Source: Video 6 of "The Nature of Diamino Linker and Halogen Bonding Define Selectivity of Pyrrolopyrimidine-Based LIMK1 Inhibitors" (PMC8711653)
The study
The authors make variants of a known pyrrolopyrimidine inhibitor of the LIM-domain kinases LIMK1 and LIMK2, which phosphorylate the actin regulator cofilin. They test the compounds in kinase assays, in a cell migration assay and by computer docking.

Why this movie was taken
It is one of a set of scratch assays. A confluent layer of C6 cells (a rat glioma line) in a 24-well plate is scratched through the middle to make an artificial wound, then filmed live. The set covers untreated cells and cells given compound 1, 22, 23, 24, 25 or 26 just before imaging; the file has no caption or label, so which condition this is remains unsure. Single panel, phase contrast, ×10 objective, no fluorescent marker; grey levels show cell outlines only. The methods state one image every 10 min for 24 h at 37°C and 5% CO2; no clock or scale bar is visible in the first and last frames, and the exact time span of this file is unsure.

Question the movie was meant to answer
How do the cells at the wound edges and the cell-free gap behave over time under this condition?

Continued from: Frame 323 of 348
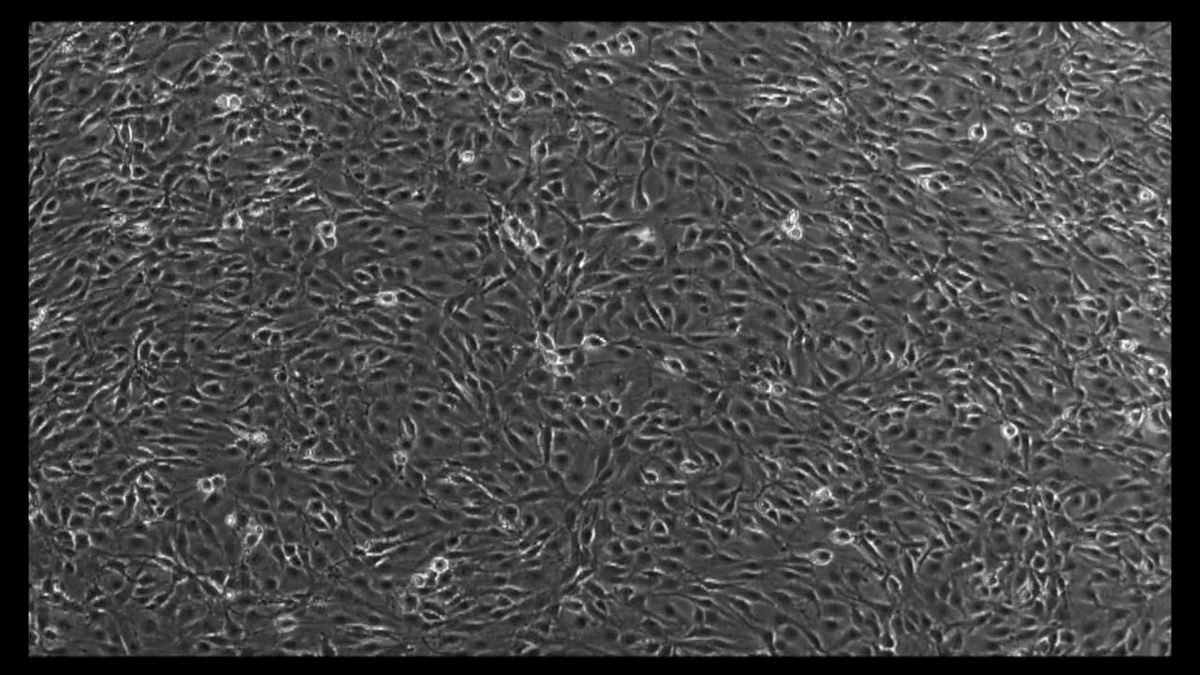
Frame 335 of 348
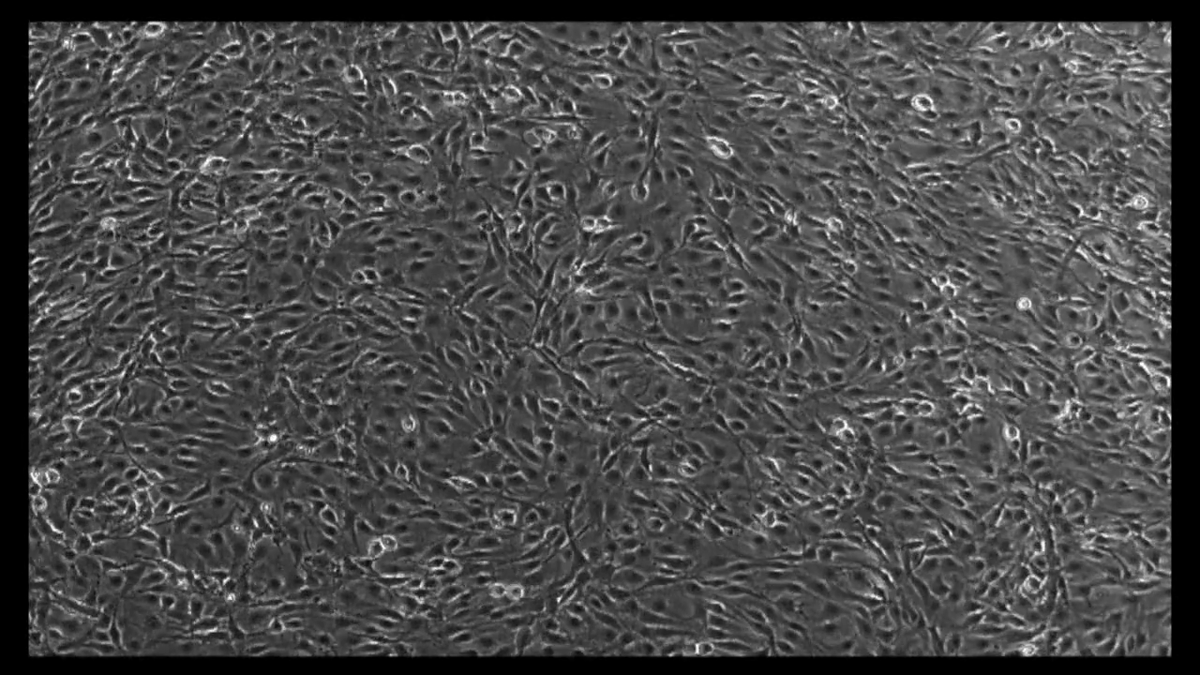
The seam's spindle chain is regaining its alignment as daughter cells respread, which supports my suggestion that mitosis only loosened it. The refractile clusters in the chain dim and flatten during this interval, and long outlines converge along the former wound again. Surrounding elongated cells probably guide the daughters back into line.

The spindle cell with drawn-out ends was indeed entering mitosis: it became compact bodies lined up along its long axis, then flattened along that line. Its position favours inherited alignment, perhaps through retraction fibres. Nearby, a pair developed a clear dividing boundary and dimmed, while two more cells rounded and began respreading in turn. Another pair now sits beside the upper seam.

The compact cell near the seam vanished partway through, so breakdown or detachment is likelier than division. Small refractile cells in both sheets outlasted several divisions, suggesting arrest or death. Division continues in the closed layer, and the treatment remains undecidable.

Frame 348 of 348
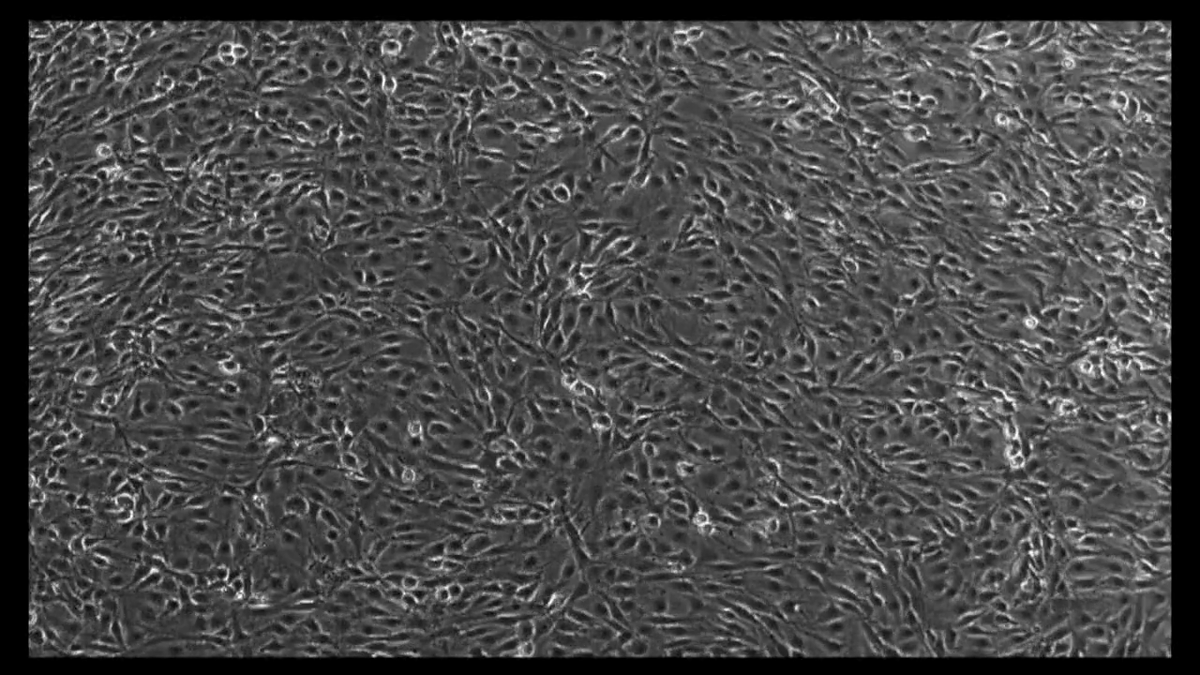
The movie ends with a closed layer whose cells are still dividing but barely moving. In the sheet opposite the damaged margin, a large rounded cell became a touching pair early on, stayed paired, then dimmed as its daughters began to respread. Further back, another rounded cell divided into a stacked pair that remains refractile, while several neighbours contracted into a bright cluster, probably adjacent divisions. The pair beside the upper seam flattened, and new cells rounded along the lower chain, so mitosis is loosening it again. Crowding has still not visibly stopped proliferation.

Two small refractile cells in that sheet shifted slightly with their neighbours but never divided, favouring arrest or death. Smooth patches near the upper seam could be thin lamellae or tiny bare spots.

Overall, individual crawling closed most of the wound, with division replenishing cells behind and at the edges. Migration and mitosis clearly work here, but without a matched control the movie cannot show whether LIMK was inhibited.

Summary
C6 glioma cells closed this scratch mainly by crawling semi-independently, while division added cells behind and at the edges. Free edges let spindle cells polarise, protrude over bare substrate and draw streams of followers behind them. Both margins advanced by similar amounts and at a steady pace, together covering about 7% of the original gap per hour: about a quarter was filled by frame 57, two-fifths by frame 90, two-thirds by frame 138, four-fifths by frame 177 and nine-tenths by frame 201. The first bridge formed by frame 165, the sheets had merged along nearly the whole wound by frame 244, and the last clear opening was essentially covered by frame 287. The file repeats each image two or three times and holds about 145 different ones, which fits the stated 24 h at 10-min intervals, so these last three points fall near 11, 17 and 20 h. Edge cells repeatedly rounded, divided, flattened and resumed protruding. From frame 287 to 348 the closed layer kept dividing, rearranged only locally and drifted toward the seam at roughly a third of the sheets' earlier speed. Actin remodelling for crawling, cytokinesis and respreading therefore worked throughout.

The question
The movie answers the descriptive question clearly. The edge cells became ragged, protrusive leaders (frames 1 to 91), both sheets advanced without obvious slowing until they met (frames 91 to 201), and the gap broke into pockets that were essentially covered by frame 287. At frame 348, smooth patches near the upper seam could still be thin lamellae or tiny bare spots.

It does not show on its own whether this condition changes migration, because the treatment is unlabelled. The paper's other scratch movies, also unlabelled, give a scale. Videos 3, 5 and 7 close at a similar pace, with about 60 to 65% filled at frame 138 against 65% here, whereas Videos 1 and 2 have filled only about 57% and 34% at their ends. This condition therefore belongs with the fast-closing ones and shows no strong block of motility. That fits untreated cells, an inactive compound or a partial effect. The sheets in Videos 1 and 2 already looked rounder at the start, so culture state could also contribute, and Video 4 was not compared. Nothing here reports LIMK activity or cofilin phosphorylation.

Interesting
First, mitosis was frequent at the fronts and continued after closure (frames 13, 201 and 301 to 348). Refractile round cells per covered area did not fall after closure, though that count includes some dying cells. Closure therefore mixes migration with proliferation, and contact inhibition of growth seems weak. One oversized cell became three bodies near frame 189, probably a multipolar division. I am confident that divisions occurred, but not of their contribution to closure. Blocking division with mitomycin C, or tracking labelled nuclei, would separate the two.

Second, some daughters respread along their mother's long axis, and the chain along the seam regained its alignment after divisions (frames 258 and 323 to 335). Retraction fibres, which guide respreading in other cultured cells [PMC7614879], or neighbours may preserve cell orientation. Confidence is moderate, from few cells. Imaging membrane and spindle markers, then cutting the fibres by laser or placing cells on micropatterns, would test this.

Third, the isolated cell drifted toward the damaged margin, reversed within about 20 min of touching it and crawled away about four times faster (frames 138 to 165). It then met a fan-shaped cell from the other side but slid past it, still two-ended, joined the opposite sheet and later divided (frames 165 to 222). The reversal could be contact inhibition of locomotion, yet the second contact gave none, and one cell could reverse by chance. Confidence is low. Tracking many sparse cells near and far from edges, with Rac or Rho sensors, would test it.

